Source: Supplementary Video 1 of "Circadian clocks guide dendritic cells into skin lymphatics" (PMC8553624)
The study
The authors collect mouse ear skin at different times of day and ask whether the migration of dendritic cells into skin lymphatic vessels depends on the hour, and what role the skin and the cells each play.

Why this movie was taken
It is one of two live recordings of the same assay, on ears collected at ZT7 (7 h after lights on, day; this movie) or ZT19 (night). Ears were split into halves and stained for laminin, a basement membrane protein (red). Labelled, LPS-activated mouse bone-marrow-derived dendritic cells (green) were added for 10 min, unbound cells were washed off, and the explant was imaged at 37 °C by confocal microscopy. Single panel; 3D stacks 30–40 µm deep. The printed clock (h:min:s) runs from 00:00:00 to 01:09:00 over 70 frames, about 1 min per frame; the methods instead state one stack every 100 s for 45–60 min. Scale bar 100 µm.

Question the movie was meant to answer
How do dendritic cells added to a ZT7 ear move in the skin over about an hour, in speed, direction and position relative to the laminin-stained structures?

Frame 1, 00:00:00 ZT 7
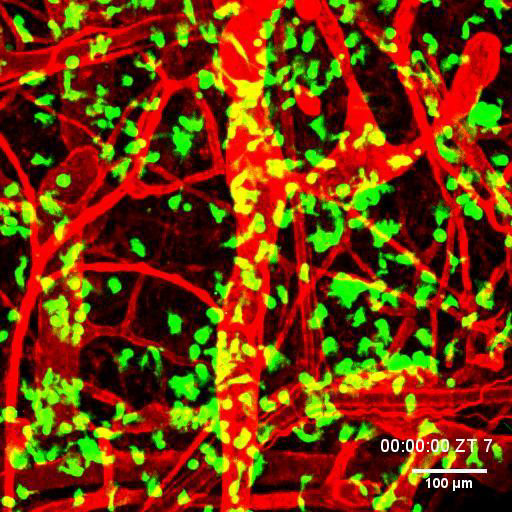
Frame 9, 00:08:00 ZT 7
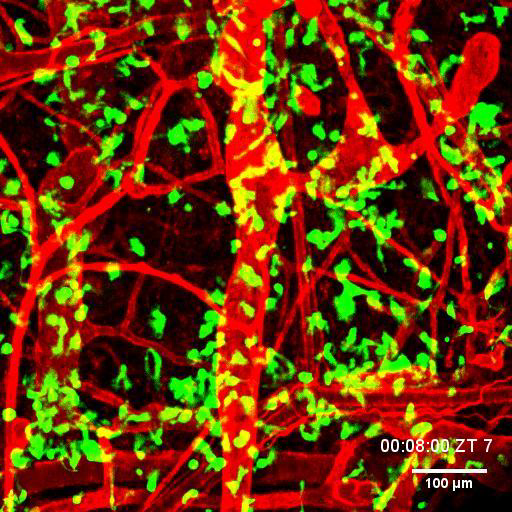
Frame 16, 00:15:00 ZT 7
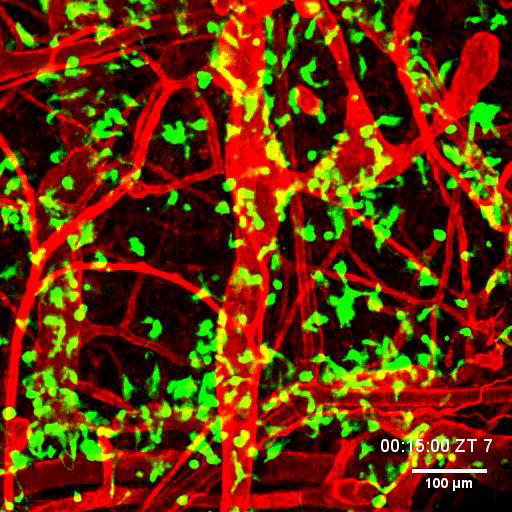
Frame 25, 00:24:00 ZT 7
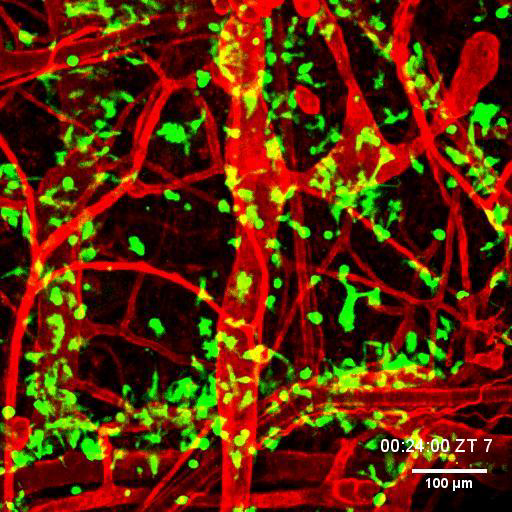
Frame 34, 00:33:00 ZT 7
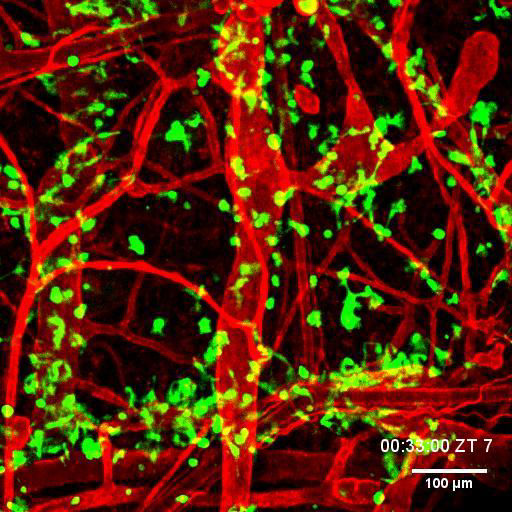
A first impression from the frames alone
One interstitial cell makes a long, nearly straight approach to the bright side branch and then docks for the rest of the movie. Seen: a soft-edged cell starts well below the branch, turns hazy around frames 6-14, sharpens at frames 16-18 and stops just outside the rim, where a cell remains to frame 70. I estimate 60-75 µm in about 19 min (about 3-4 µm/min) from the sheets, linking positions by proximity. Inference: the blur fits travel at another depth followed by a rise to the vessel. This directed run goes to the bright vessel system, whereas the notes assign guidance mainly to the faint tubes, so the side branch, or something beneath it, may also attract cells. Chance persistence of one cell could explain it.

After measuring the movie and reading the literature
One cell walks straight to a lymphatic vessel
One dendritic cell added to daytime mouse ear skin crawls about 70-77 µm in a gently bent line to the edge of a wide vessel and stops there, and the source paper already outlines that vessel as lymphatic and draws what looks like this same track.

What cannot be tested comes first: the movie carries no label for chemokine, receptor or lymphatic identity and no depth, so why this cell took its path remains inference. This is one cell in one movie.

The event itself is real. In the dark notch below the right end of the wide side branch, one cell is continuous in every frame from 1 to 22, distinct from two still neighbours. It travels 69.6 µm net by frame 16 (straightness 0.96) and 77.2 µm by frame 20 (0.91), at about 4.1 µm per frame, along a shallow S. Its speed is 4.1 µm/min by the printed clock but 2.4 at the 100 s interval in Methods. Distance to the outlined vessel falls from 76 to 3 µm. Drift is negligible. The haze sits mainly in the broad front while the rear stays sharp, so a thin spread lamella explains it as well as a change of depth. The cell then stays at the rim, but another cell touches it at frame 56, so its identity is firm only to about frame 54.

The reader's puzzle, that the bright branch should not be a main target, does not hold. Fig. 1j is this same field and outlines the branch as a lymphatic vessel. It also draws a track of the same shape in the same place, ending on that outline; the match is by eye.

Is directed approach more than chance? In ZT7 frames 1-20, 25 of 27 interstitial runs over 20 µm headed towards the nearest outlined vessel, mean cosine 0.64, against -0.03 to 0.11 for rotated or mirrored masks; without the 80 µm start limit, 28 of 34. The bias was absent in ZT7 frames 21-40 (6 of 12) and no better than altered masks in frames 41-60. In ZT19 it was not convincing in frames 1-20 (6 of 8; 11 of 19 without the limit), and in frames 21-40 clear only with the limit (9 of 9; 11 of 15 without). I therefore claim early ZT7 bias only. Thin-tube contact may contribute early, but the cell later leaves the tube.

The source plots velocity, directionality and distances for this assay, and shows CCL21 gradients and poor crawl-in by Ccr7-null cells. The nearest outside paper opened, PMC7946817, shows approach within 60 min and random Ccr7-null cells. Nothing is left as new beyond describing one track, so I score it low.

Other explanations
1. Chance persistence of one walker, about 15%. For: n=1, and two of 27 early ZT7 runs over 20 µm did not head towards a vessel; no bias in ZT7 frames 21-40. Against: 25 of 27 in the same frames and the altered-mask nulls.
2. Contact guidance along a thin laminin tube or unseen collagen, about 20% as a contributor. For: the cell is 7-15 µm from a thin laminin structure in frames 1-12. Against: it then diverges, to 26 µm by frame 20. Not exclusive of chemotaxis; collagen is not imaged.
3. An attractant special to this branch or something beneath it, about 3%. The branch is already outlined as lymphatic.
4. Two cells joined by proximity linking: about 3% for frames 1-20, perhaps 20% after the contact at frame 56.
5. Haze as a change of depth: plausible (about 50%), untestable in a projection; a thin spread front would look alike.
6. Drift, splice or focus artefact: rejected (still neighbours).

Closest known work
PMC8553624 (source; opened): same field and apparently the same track; only the individual cell is undiscussed.
PMC7946817 (opened), nearest outside paper: activated DCs on split ear explants approach lymphatic capillaries within 60 min while Ccr7-null cells are random; endpoint distances and a rotated-mask control instead of live tracks.
PMC11294460 (opened): DCs approach, dwell on and cross ear-explant lymphatics, preferentially at multicellular junctions; straightness and arrest measured on cultured endothelium.
PMC12839967 (opened): reviews haptotactic guidance along a CCL21 gradient of up to 50 µm, citing Weber 2013 and Tal 2011 (neither opened).
PMC8008951 (abstract only): docking through LYVE-1 and hyaluronan.
Left as new: nothing beyond describing one track.

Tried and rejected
An unrestricted nearest-blob tracker jumped to the motionless cell below and was replaced by a masked track. Population tracking crashed once. A second version lost the focal cell, failing its positive control, though it still gave cosine 0.43 for 29 ZT7 runs over 20 µm without an upper distance cut. The third recovered 15 frames of the focal run and was used. A general claim of vessel bias in both movies at all times was dropped after the altered-mask test. A day/night comparison was not attempted: one movie each and uncertain frame intervals. Video 3 not tracked.

